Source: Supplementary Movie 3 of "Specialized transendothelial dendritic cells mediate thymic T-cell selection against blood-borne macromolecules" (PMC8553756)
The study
The authors graft embryonic mouse thymi under the kidney capsule of recipient mice, image the grafts in living, anaesthetised animals by multiphoton intravital microscopy, and study how thymic dendritic cells behave and how material in the blood reaches the thymus.

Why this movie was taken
It shows dendritic cells together with blood vessels in a grafted thymus with intact blood flow. The recipient was irradiated and given mixed bone marrow from CD11c-YFP and wild-type donors, so only some dendritic cells are fluorescent (green). The vessel lumen is filled with an intravenously injected label, Qtracker 655 (magenta); the vessel wall itself is not labelled. Stacks cover 32 µm in depth, one every 21.3 s; the printed clock runs from about 21 s to 20 min 14 s. Scale bar 20 µm. The movie is a compilation: ordinary playback, then a rotating surface-rendered version of the same video, then a 3D reconstruction, apparently cropped. In the rendered parts, smooth surfaces are computer-drawn and changes of viewpoint are not tissue movement.

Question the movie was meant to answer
How are dendritic cells arranged relative to blood vessels in the living thymus, and how do they behave over time?

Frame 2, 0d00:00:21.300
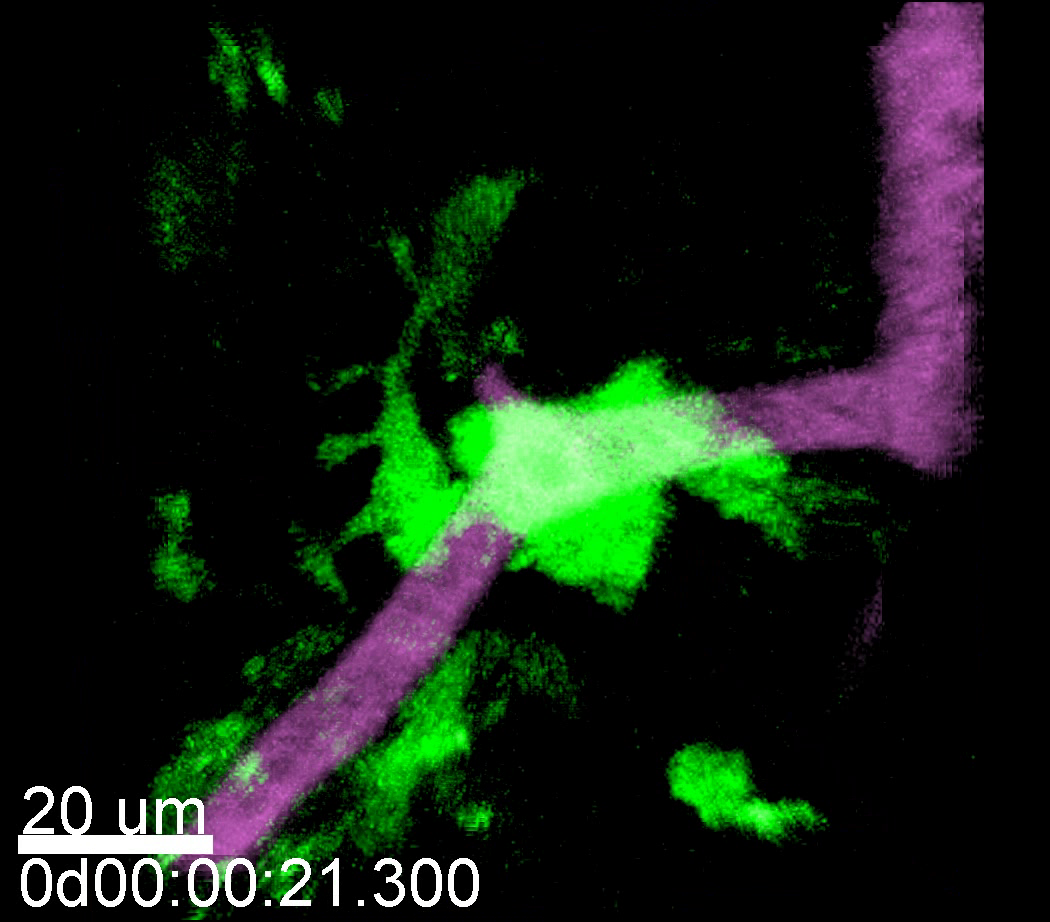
Dendritic cells in this grafted thymus sit among densely packed developing thymocytes, which are unlabelled and probably fill much of the dark space together with stromal cells. Thymic dendritic cells are known to display self-antigens so that self-reactive thymocytes are deleted or diverted into regulatory T cells. Some of those antigens come from the blood (PMC3397991), so a dendritic cell's position relative to a vessel could determine what it can sample. The movie asks whether these cells stay at the vessel, crawl along it or pass by.

At the start, Qtracker fills a branching microvessel about 7–9 µm across, a capillary-like calibre, with continuous lumen label that shows it is perfused; one arm connects to a wider vessel. A large CD11c-YFP mass, some 30 µm wide and possibly more than one cell, lies at a bend where a short side branch emerges, and it spreads beyond both sides of the lumen. Next to it, a branched cell sends processes out into the parenchyma, while other YFP-positive cells flank the vessel further along and a compact one lies well away from it. The overlap suggests close wrapping, but in a 32 µm stack the cell could lie above or below the vessel, and the unlabelled wall hides whether any process enters the lumen. Wild-type-derived dendritic cells are invisible, so true coverage may be greater.

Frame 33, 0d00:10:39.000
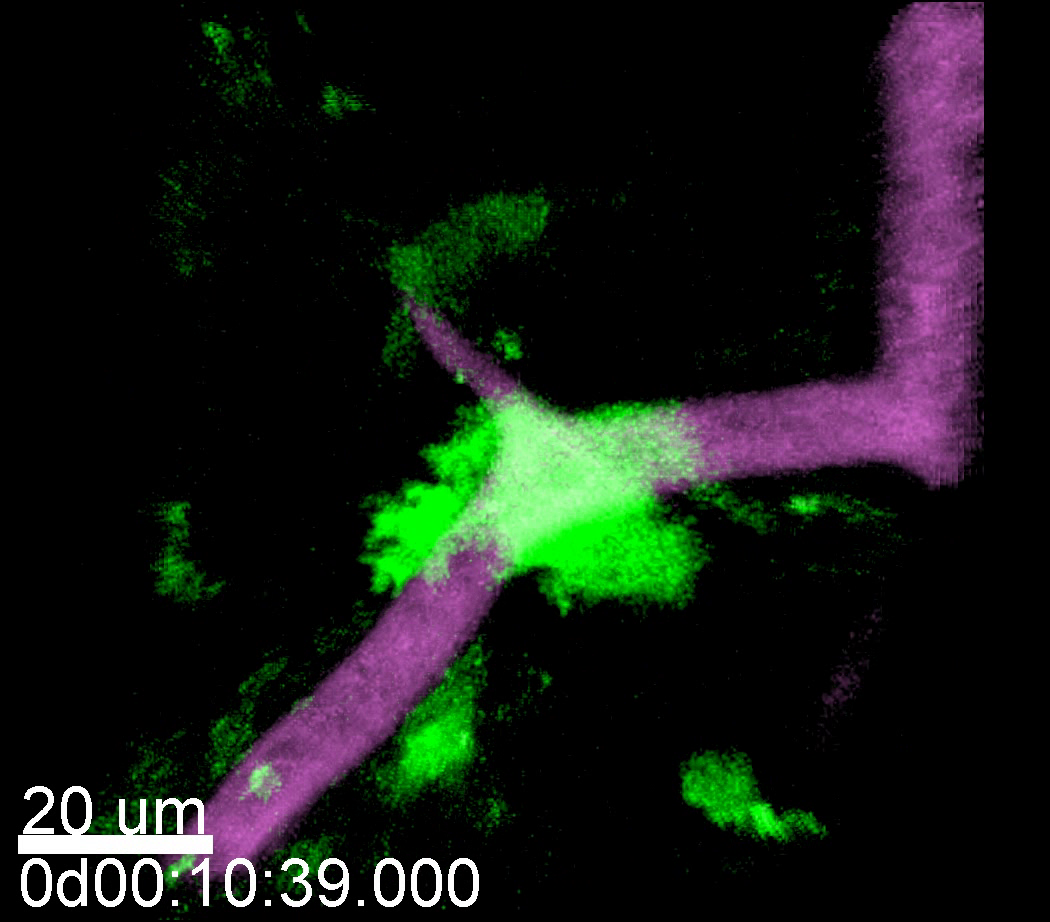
The perivascular dendritic cell mass holds its place at the vessel branch for ten minutes while remodelling its edges, which looks more like anchored probing than crawling along or passing by. Its parenchymal lobe swells over the first 5 min. Its YFP edge then draws back about 9 µm along the connecting arm, mostly between 5 and 9 min, and from about 8 min a ruffled lobe pushes out on the opposite flank. Actin-driven protrusion, with adhesion to the vessel, probably underlies this, and it could widen the area sampled.

The neighbouring branched cell behaves differently: it stays against the mass while it draws in its side processes, detaches at about 8.5 min, and shortens along the side branch until little is left by 10.6 min. It may be migrating away or leaving the imaged depth. The distant compact cell barely moves.

The side branch reopens to plasma. Its Qtracker stub empties by 1.8 min, label reappears at the far end at 2.1 min, and the gap closes toward the junction by 3.9 min, leaving about 18 µm filled. Meanwhile Qtracker disappears from the branch mouth, where YFP stays bright, and returns by 3.6 min. One or more unlabelled blood cells moving through the branch into the junction would explain this order better than a shift in depth.

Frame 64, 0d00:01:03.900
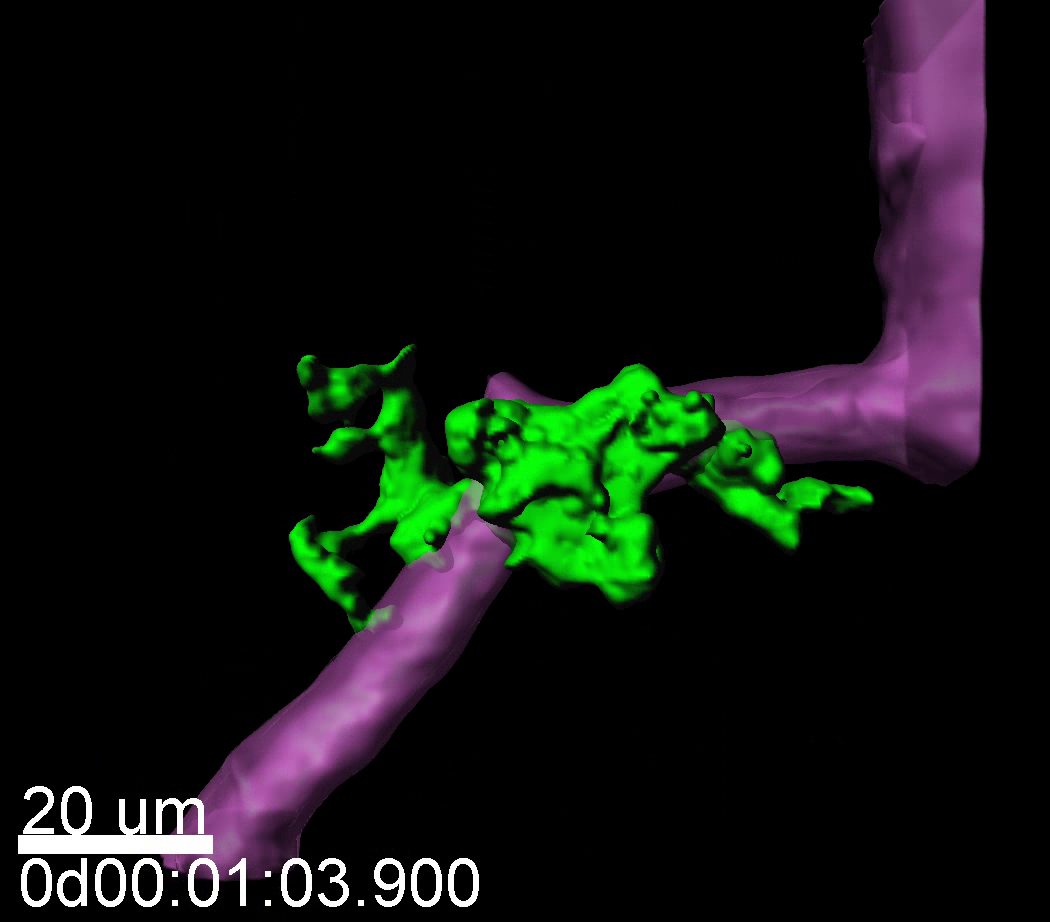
The perivascular dendritic cell mass stays at the branch through 20 min, its centre wandering only about 4 µm, while its edges keep turning over, which strengthens the case for anchored probing. Its broad parenchymal lobe narrows to a pointed process by about 14 min, then withdraws and leaves small fragments and a thin curved process. The lobe on the other flank persists, ruffled throughout. Beside the connecting arm, a YFP-positive loop forms at 17.8 min and tightens from about 9 to 6 µm by 19 min; a process may be curling around an unlabelled thymocyte or engulfing fluid.

A Qtracker-free void about 5 µm long travels along the connecting arm toward the mass at about 8 µm/min from 13.8 to 15.6 min, lingers near the YFP edge for a minute and is gone by 16.7 min. A second enters from the wider vessel at 17.8 min and advances 12 µm in 2 min, eventually spanning the whole lumen. Crawling leukocytes are likely: CD4 T cells crawl at about 9 µm/min inside glomerular capillaries (PMC5821889). The larger arm meanwhile widens from about 8 to 10 µm, for unknown reasons.

The clock then restarts because the same recording is replayed as surfaces; the cells have not reversed. At 1 min the mass covers the viewer-facing side of the vessel, while the branched cell touches its flank. These thresholded surfaces cannot establish entry into the lumen.

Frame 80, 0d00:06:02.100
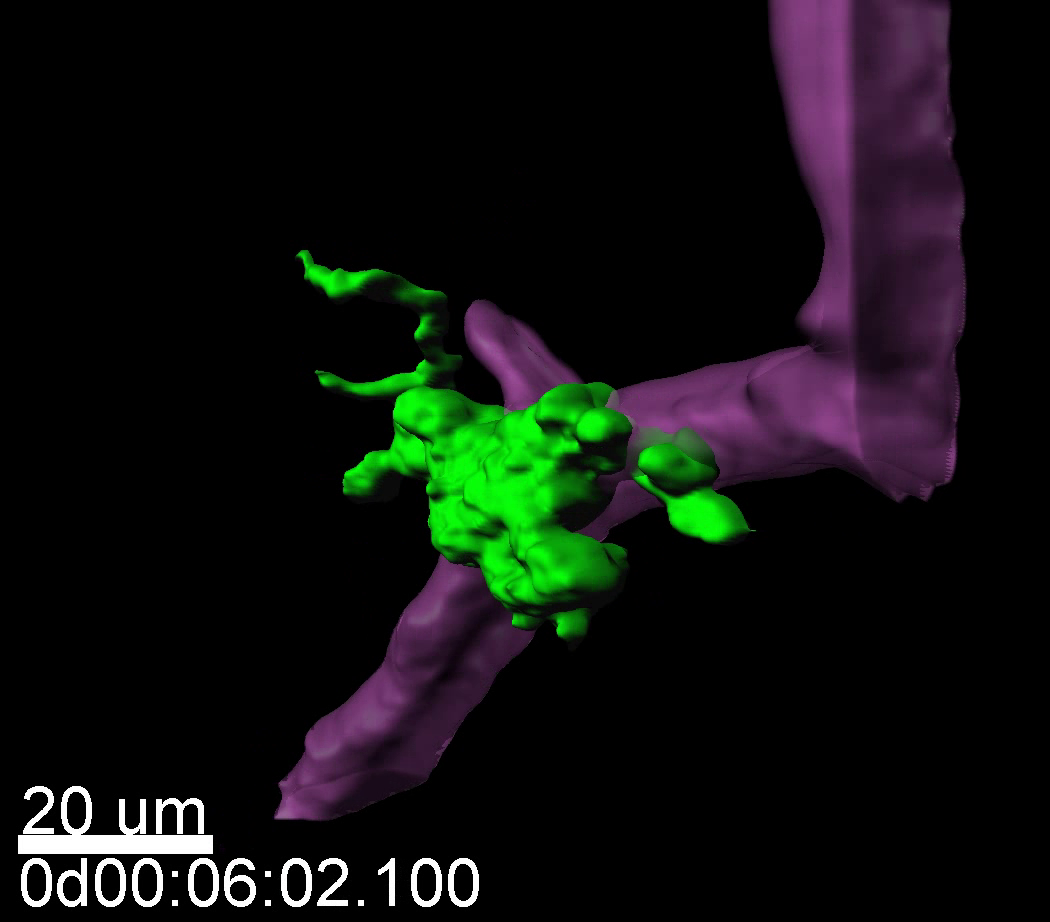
The perivascular dendritic cell mass keeps its body at the vessel branch for another five minutes of the replay and reshapes mainly at its margins, as expected of an anchored, probing cell. Beside the connecting arm, the thin YFP-positive extension reaching away from the lumen loses its rendered tip between about 3.5 and 4.6 min, leaving compact lobes. The first playback shows dim YFP persisting there for several more minutes, so the process probably fell below the surface threshold and did not retract abruptly.

The branched cell also remodels: its lower process shortens by about 5 min while slender processes persist near the side branch, and it still abuts or overlaps the mass.

Some YFP shows through the translucent lumen surface, which fits a process behind the vessel or one crossing its wall. The changing viewpoint confirms close apposition but cannot decide between these. The side branch's Qtracker-filled lumen opens between 2.8 and 3.5 min, as in the first playback, so it is a real refilling and not merely exposed by the rotation. At 3.5 min the lumen also pinches near the wider vessel, perhaps around a passing blood cell.

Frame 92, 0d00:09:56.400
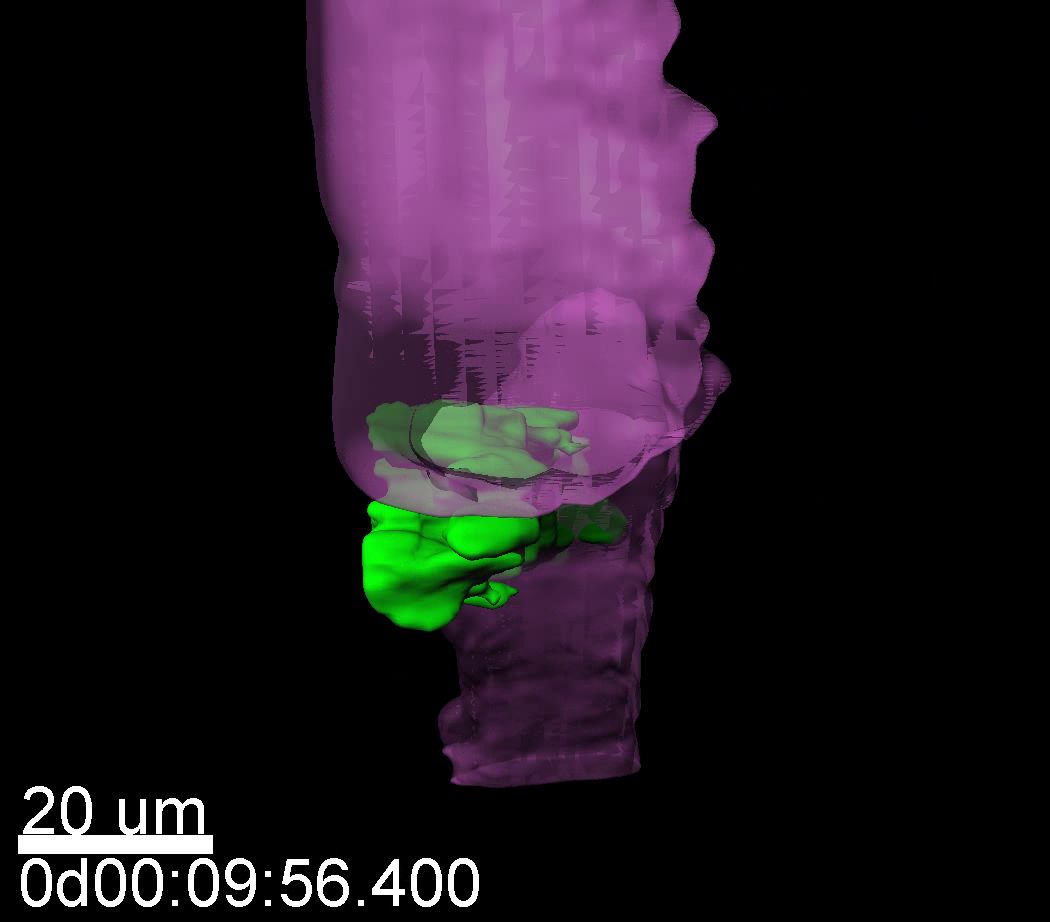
The perivascular dendritic cell mass stays anchored at the vessel branch to nearly 10 min, and the rotated view shows most of its YFP body on one side of the vessel in depth. Slender YFP projections reach from this body across the vessel's width, and some show through the translucent lumen surface. This strengthens the case for processes pressed against, or possibly crossing, the wall, which could give access to blood-borne material. Entry remains unproven: part of the overlap comes from looking through the nearer vessel arm, and axial blur probably deepens both surfaces.

The branched cell, now reduced to one long slender body beside the side branch, persists to 8.2 min and then vanishes from the surfaces within 21 s. The first playback shows it fading and shortening over another two minutes, so its signal has dropped below the surface threshold; it has not retracted at once. The mass's lower margin continues to change shape, consistent with local probing.

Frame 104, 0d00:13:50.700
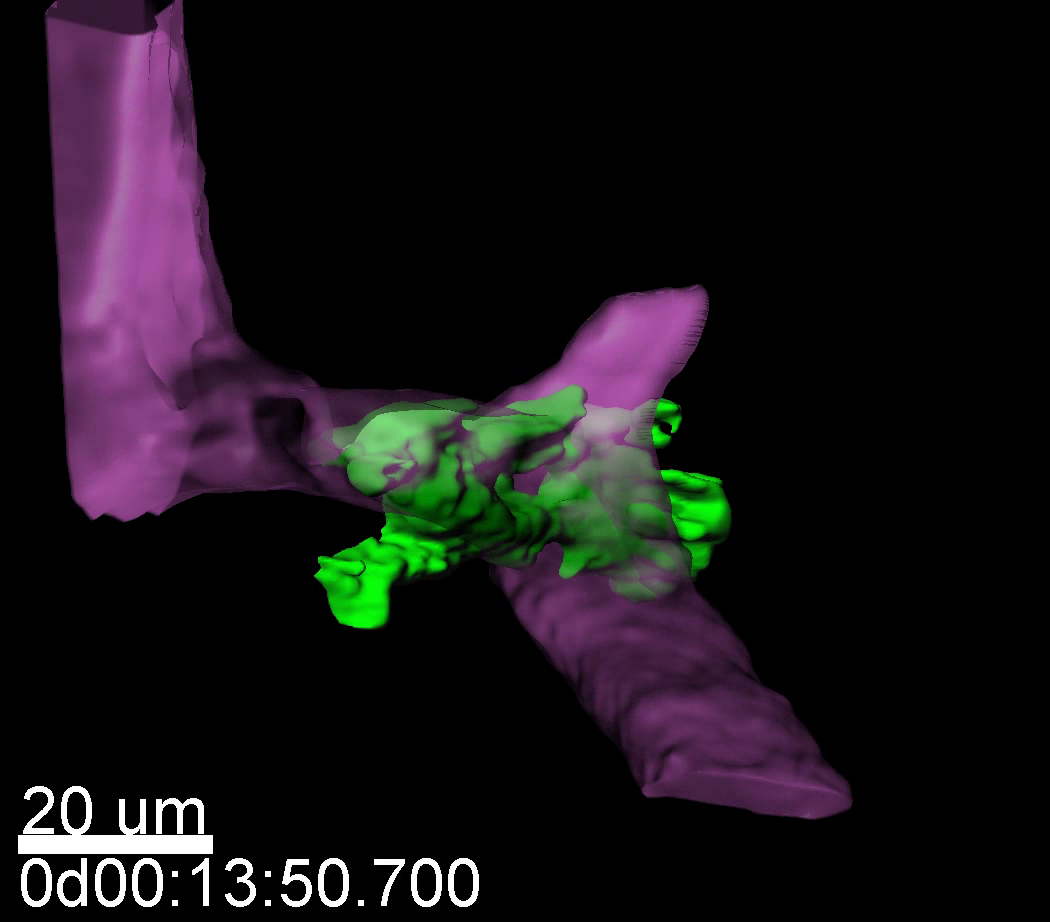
The perivascular dendritic cell mass stays anchored at the vessel branch while it thins a parenchymal lobe into a stalk. The lobe is broad until about 12.4 min. By 13.1 min it is a narrow neck with a knobbed end, which remains at 13.9 min. Since the first playback showed the same lobe narrowing, this is shape change and not just the new viewpoint; actomyosin contraction behind an adherent tip could produce it.

From this angle YFP-positive lobes also emerge beyond the opposite flank of the vessel arm. So although the body lies mainly to one side in depth, the mass reaches around both flanks, giving broad contact with the wall. YFP still shows through the lumen surface, but this does not prove entry.

At 13.9 min a gap opens in the Qtracker surface of the connecting arm. It is the first of the voids that the first playback showed travelling toward the mass, so an unlabelled blood cell is a better explanation than thresholding of a local dip.

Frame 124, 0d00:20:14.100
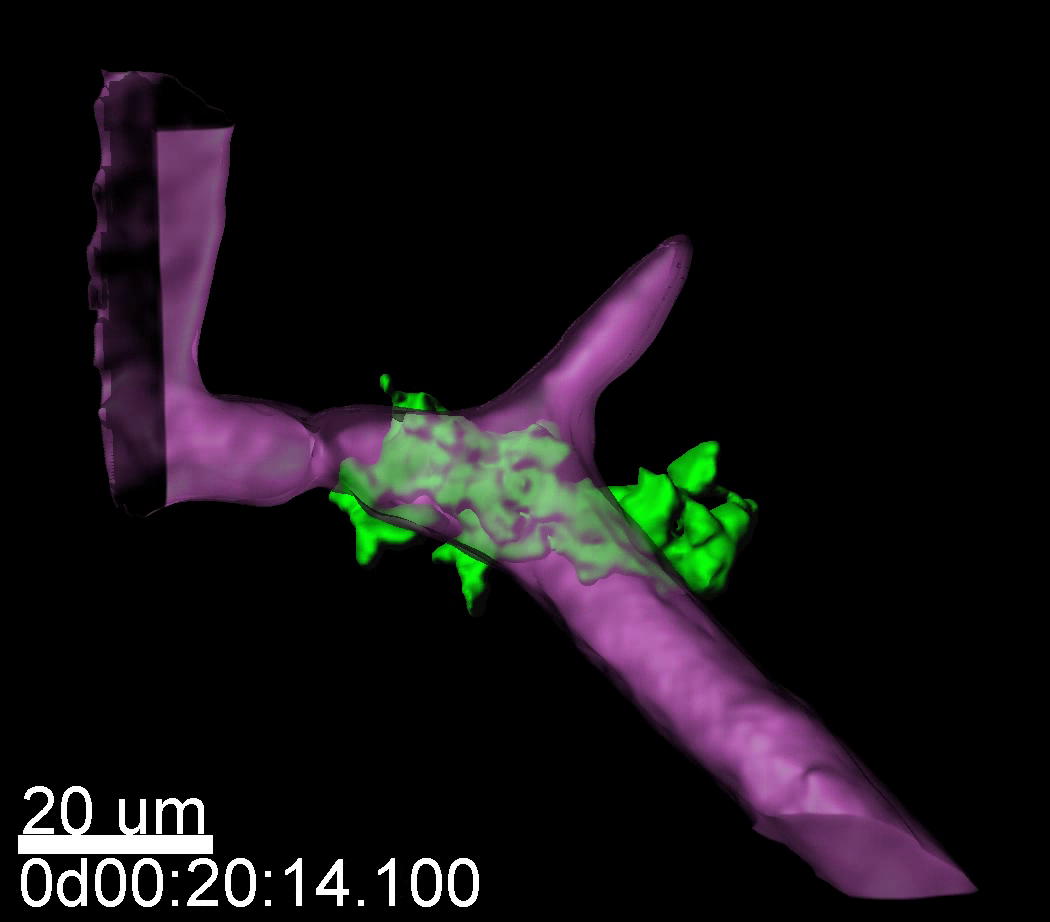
The perivascular dendritic cell mass ends the recording still anchored at the vessel branch, while its processes turn over within minutes. The knobbed stalk thins but keeps its tip until about 16 min, and by 17 min only short lobes remain. A blunt lobe occupies this side by 18 min, lengthens by 19 min and is a short point by 20 min. On the other side of the arm, a thin process curls into an almost closed loop by 18.5 min and dwindles to fragments by 20 min. The lobes across the vessel persist, becoming broader and more jagged. This fits repeated local probing, though rotation and thresholding alter the outlines.

The Qtracker surface again looks continuous along the arm at 16 and 17 min. A gap then opens near the wider vessel at 18 min, with waists progressively closer to the dendritic cells at 19 and 20 min. The first playback follows this void frame by frame, moving at about 6 µm/min and slowing several micrometres short of the YFP edge, so one crawling, unlabelled blood cell is the likeliest cause.

YFP still overlaps the lumen, but entry remains unproven.

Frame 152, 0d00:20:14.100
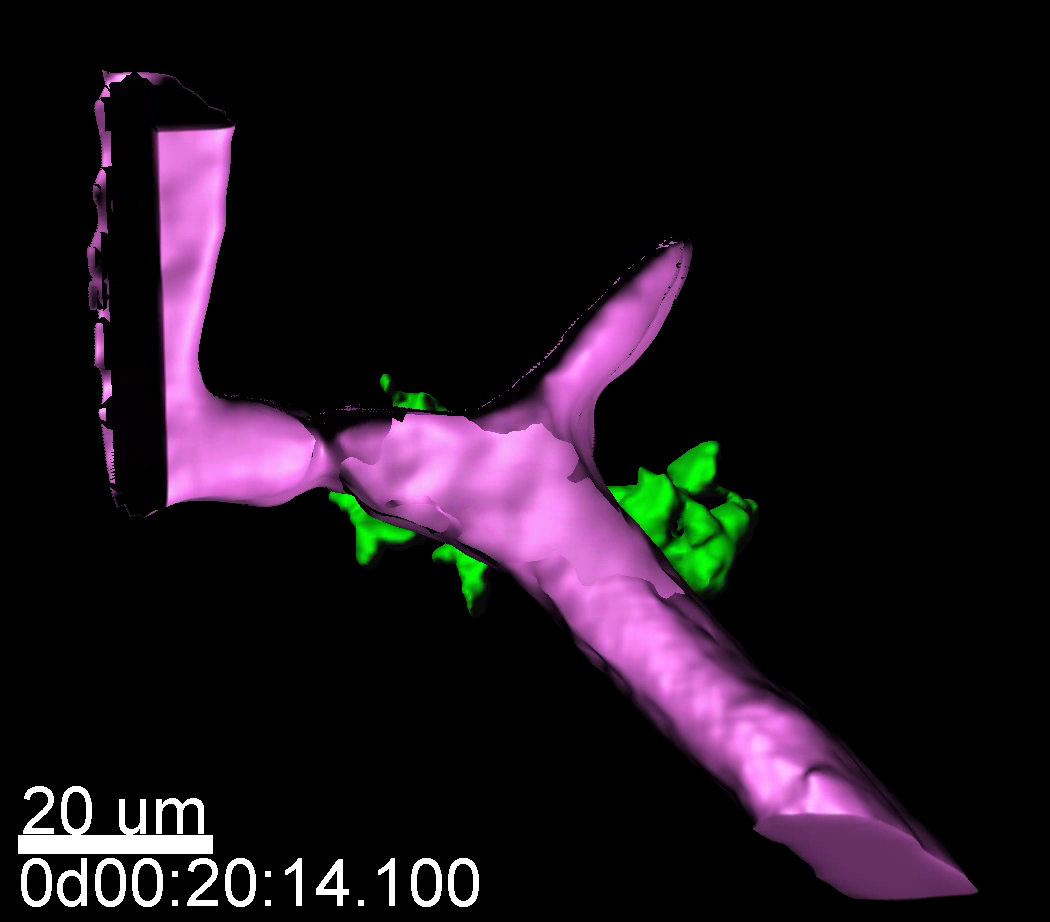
The tissue does not change over this interval: the clock stays at 20 min 14 s, so the dendritic cells and blood are held at a single moment while the Qtracker lumen surface is made opaque. What this adds is depth order. The central YFP-positive part of the perivascular mass, some 30 µm across the branch point, disappears completely behind the opaque surface, so from this side it must lie inside the rendered lumen or on the vessel's far side, with none of it in front. Only the ruffled lobes on one flank and the short points and fragments on the other remain exposed.

That arrangement fits cells spread across the far side of the vessel with edges reaching around both flanks, but processes crossing the wall would be hidden in the same way. The cell-shaped patch lingering on the lumen is a rendering effect, not a dent in the vessel. A cutaway or a view from the far side would separate these possibilities.

